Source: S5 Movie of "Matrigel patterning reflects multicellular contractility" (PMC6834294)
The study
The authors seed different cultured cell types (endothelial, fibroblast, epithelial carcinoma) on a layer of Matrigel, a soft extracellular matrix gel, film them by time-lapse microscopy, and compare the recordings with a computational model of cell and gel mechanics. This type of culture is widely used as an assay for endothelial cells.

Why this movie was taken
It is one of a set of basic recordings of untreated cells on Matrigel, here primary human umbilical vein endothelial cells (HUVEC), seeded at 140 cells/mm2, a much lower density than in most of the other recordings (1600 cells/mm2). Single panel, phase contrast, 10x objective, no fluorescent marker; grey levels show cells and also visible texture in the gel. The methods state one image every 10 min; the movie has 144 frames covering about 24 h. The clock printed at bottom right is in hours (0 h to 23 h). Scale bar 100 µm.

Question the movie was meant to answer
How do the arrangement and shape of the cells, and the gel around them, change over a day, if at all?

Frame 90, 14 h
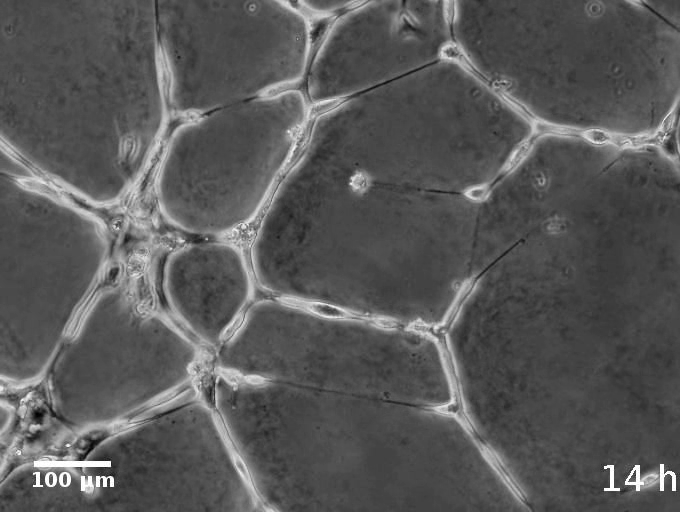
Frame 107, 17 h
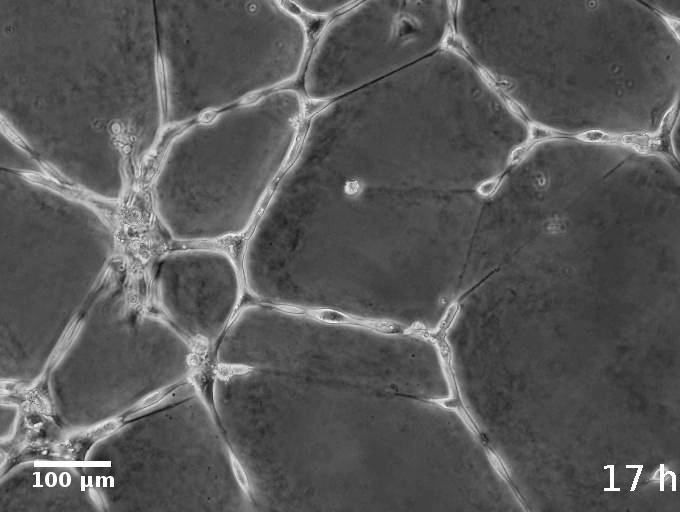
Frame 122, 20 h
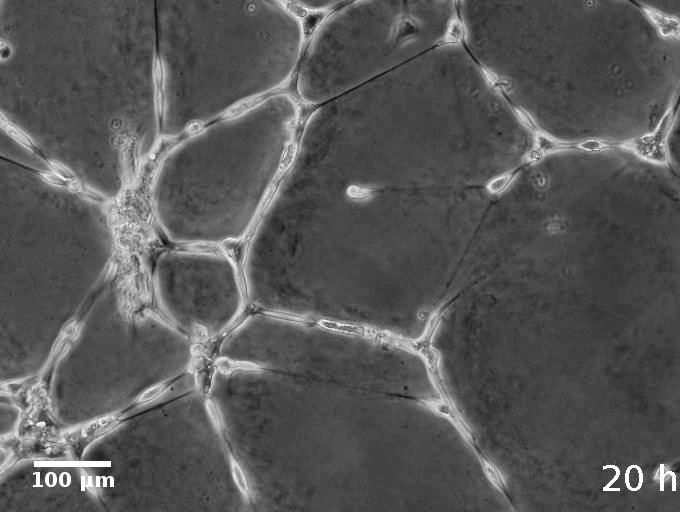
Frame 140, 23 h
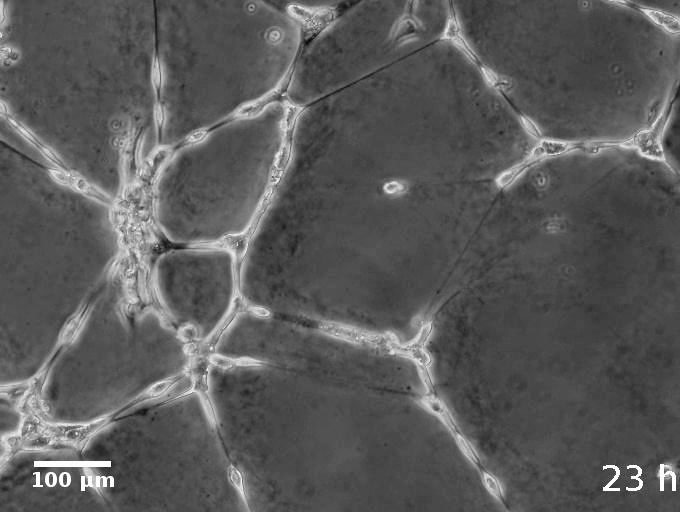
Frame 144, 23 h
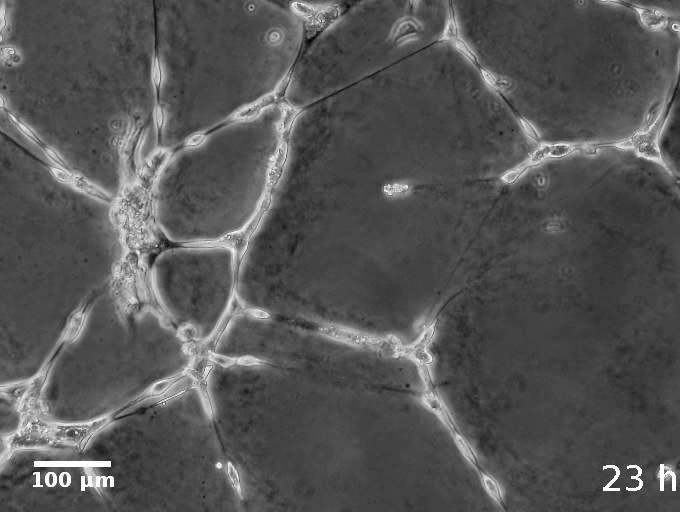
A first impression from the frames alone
Late burst of inward contraction while the cord contains a granular, possibly dying segment. Seen: junction and gel motion had slowed. The cord breaks near frame 113-115 and recoils little. The right junction then moves inward by about 35 µm up to roughly frame 131, with the adjacent gel following. Over the same period a granular, beaded segment sits in the cord (clear at frame 127). After the cord thins and opens again, the motion stops and slightly reverses. Known: apoptotic cells in epithelia can contract and pull on neighbours. Inference: the late pull may come partly from a dying cell shortening, so damage could add tension before it removes the link. Ordinary contraction by the reconnecting healthy cell is an equally good explanation.

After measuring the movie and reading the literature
Snapped cell cord reconnects, then pulls its junction
In one event late in the film, a stretched cord of endothelial cells snaps, an intact-looking cell re-extends across the gap, and the far junction with its gel is dragged about 36 micrometres inward; a granular, possibly dead fragment in the cord is mostly carried along, and what drives the pull is untested.

The decisive tests, a death marker and caspase inhibition against blebbistatin, cannot be run on this film. The motion is confirmed in one event; its cause is untested.

Before the event, gel beside the right junction moves only 1-9 µm per 100 min. Between frames 114 and 115 the cord snaps and the junction springs outward about 7 µm, so the cord was under tension. From 117 to 126 it moves inward about 36 µm with adjacent gel following. Fixed debris stays still and the motion is local.

The first reader suspected a dying granular segment. Two kinds of granular material must be separated. An old cluster near the junction was granular from about frame 90, and more of the cord from 103-104, without a comparable pull. During the pull, a tracked feature in it stays 43 px from the junction (frames 118-125), so this part is carried. The second is the left, intact-looking cell: it retracts at the snap, re-extends about 35 µm in 30 min and meets the old cluster at 119-120. It then becomes dark and vacuole-like and loses its bright outline between 127 and 128 (texture SD 21.3 to 14.9; control steady). The pull stops at 126-127 and the left link is open by 128.

I favour live contraction by this bridging cell (about 60%), with several results against a simple version. At onset it was lengthening, about 46 to 58 px, so early force must pass through a protrusion or gel strands. Later, the span from its rear to the tracked feature falls from 98 to 59 px, but only about half is the cell; about 9 px is gap closure and about 10 px lies at the front of the old cluster, as shortening or overlap (ends by eye). Rejoining alone is not enough: of three episodes in this film, one gave a large pull, one a small one, and one almost none. A dying bridging cell whose last contraction made the pull remains possible, and overload injury fits equally well.

Three other movies were viewed and none resolves a comparable event. The source paper describes cords that break and retract and models relinking under tension, but calls cell death hardly detectable. Forceful apoptotic contraction is known in fibroblasts, and recoil on adhesion failure in migrating cells. What is left as new is one tracked example, so interest is low.

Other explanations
1. Old granular remnant contracts and contributes: about 12%. For: about 10 px at its front may have shortened after contact. Against: its tracked rear part stays 43 px from the junction over 118-125; whole length did not shorten over 116-119; granular for about 4 h without a comparable pull.
2. The re-extending cell is itself injured or in early apoptosis, and its terminal contraction gives the pull: about 20%. For: blunt bright outline from 115, dark vacuole-like contents at 121-127, one-interval loss of outline at 127-128, within 1-2 frames of the end of the pull. Against: its tip advances about 35 µm in 30 min, as a live cell would; overload injury gives the same order of events.
3. Passive redistribution of tension by gel or neighbouring cords: about 7%. For: motion begins before visible contact. Against: the break first gave outward recoil, and the inward pull is local to this cord.
4. Drift, focus or splicing: about 1%. Against: stationary debris, no global jump in these frames, stable control texture.

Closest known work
PMC6834294 (opened; source, nearest): same - contractile cords break and retract with co-moving gel, and model links re-form and re-tension. Left as new: one tracked break, rejoin and pull, with the bridging cell losing its outline at the end.
PMC8087448 (opened, passages): same - apoptotic fibroblasts contract forcefully, caspase-cleaved ROCK1 required; differs - induced death, single cells on pillars, no cord.
PMC6414652 (opened, passages): same - stretch of aligned soft matrix and recoil on adhesion failure; differs - migrating mesenchymal cells on synthetic fibres, no rejoining cord.
PMC2711623 (not opened, abstract opening only): contractile cells on strain-stiffening gels affected by distant neighbours.
PMC7810754 (not opened, abstract opening only): neighbour protrusions and actomyosin cables in apoptotic extrusion from epithelia.

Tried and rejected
Old remnant as sole motor: disfavoured by the fixed 43 px distance and by its age, not excluded because its front may have shortened about 10 px. 'Reconnection always pulls': rejected, 1 of 3 episodes large, 1 small, 1 almost none. 'Burst' exceptional for the whole movie: rejected, field maxima reach about 60-73 µm per 10 frames in the first 5 h; it stands out only late. Those early motions were not scored for damaged cells, so the first reader's test of equal speed without damage was not done. Bright-pixel count as a halo measure: too noisy over 115-126. Drift or focus: rejected. Literature searches for cord rupture, regression or reconnection gave no direct match; open-access titles and abstracts only.

